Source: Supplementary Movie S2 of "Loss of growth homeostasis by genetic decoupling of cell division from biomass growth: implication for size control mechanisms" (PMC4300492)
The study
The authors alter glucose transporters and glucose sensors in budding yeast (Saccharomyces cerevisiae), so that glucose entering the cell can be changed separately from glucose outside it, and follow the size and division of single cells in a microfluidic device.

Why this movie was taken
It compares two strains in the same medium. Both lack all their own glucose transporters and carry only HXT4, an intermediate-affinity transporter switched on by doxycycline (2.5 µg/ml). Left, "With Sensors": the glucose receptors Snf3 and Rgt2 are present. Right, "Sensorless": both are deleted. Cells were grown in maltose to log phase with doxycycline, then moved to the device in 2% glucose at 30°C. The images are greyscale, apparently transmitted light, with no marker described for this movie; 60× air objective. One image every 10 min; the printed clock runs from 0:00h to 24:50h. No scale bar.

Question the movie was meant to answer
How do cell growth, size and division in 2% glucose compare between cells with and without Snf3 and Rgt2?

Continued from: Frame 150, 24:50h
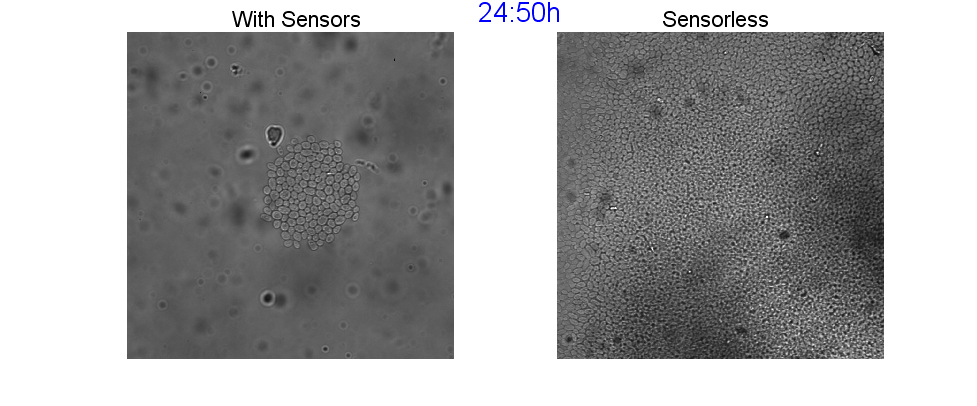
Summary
Both strains must feed on glucose brought in by Hxt4 alone, with doxycycline driving HXT4 so that Snf3 and Rgt2 are largely bypassed for its transcription. Both start alike: through about 6:20h each roughly doubles every two hours or a little longer.

Growth rates separate between 6:20h and 9:30h. Sensorless cells keep doubling in roughly 2 to 2.4 h up to 15:50h; their colonies then fuse and close the field by 24:00h. Sensor-bearing cells go from about 45 bodies at 9:30h to 70 at 12:40h, 90 at 15:50h and some 140 at 24:50h. Their colony adds nearly constant area per hour, so its doubling time lengthens smoothly from about 3.5 h to about 15 h. They stay intact and keep making buds, so this is a progressive slowdown, not a full stop. Open medium surrounds the slow colony, so crowding cannot explain it. Sensorless cells become elongated from about 8:30h and stay so, about 1.9 times as long as wide, while sensor-bearing cells round up to about 1.4.

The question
In 2% glucose, cells without Snf3 and Rgt2 grow and divide faster over the day than cells with them, although both begin at similar rates. The frames at 9:30h, 12:40h and 15:50h show this best: the founding sensorless cell's lineage overtakes a colony started from about four bodies, and other sensorless groups also expand strongly. Groups entering from outside inflate the final coverage, so 24:50h alone would mislead.

The movie answers growth and division fairly clearly, but for one field per strain. It answers size partly: at 15:50h sensor-bearing cells are about a quarter wider and roughly 15% larger in outline, and they enlarge somewhat more by the end, but crowding blurs borders and there is no scale bar. It does not identify the mechanism. In the study's companion movie, sensor-bearing cells with the same transporter, maltose history and doxycycline dose keep doubling in about 2 to 2.5 h in 0.1% glucose; its 2% panel is this same recording, not a replicate. Together they suggest that slowing needs both high external glucose and the sensors.

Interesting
1. Sensor-bearing cells slow progressively, beginning after two or three generations. The companion movie makes diluted maltose reserves alone unlikely. Its legend describes glucose influx as constant between 0.1% and 2%, which favours a sensor-dependent brake over reduced entry, though neither movie measures uptake. I am confident of the slowdown, not the cause. Track Hxt4-GFP and glucose uptake over time in both strains.

2. Sensorless cells stay elongated through many fast divisions, more so than fast-dividing sensor-bearing cells in 0.1% glucose (about 1.6 times as long as wide), so speed alone does not explain it. Prolonged bud-tip growth, from delayed Clb-Cdk1 or Snf1-driven filamentous growth, is possible. The shape difference is clear; the cause is a guess. Test Snf1 phosphorylation, delete STD1 or SWE1, and image polarity markers.

3. A bud that appears on the slow colony's rim at 22:40h nearly doubles in diameter by 24:00h, not much slower than the first sensorless bud. If typical, slow division would come mainly from rare passage through Start, not from poor bud growth. I am unsure, since it is one bud beside an out-of-focus spot. Use Whi5 and septin reporters to time G1 and the budded phase, and measure many buds at higher magnification.

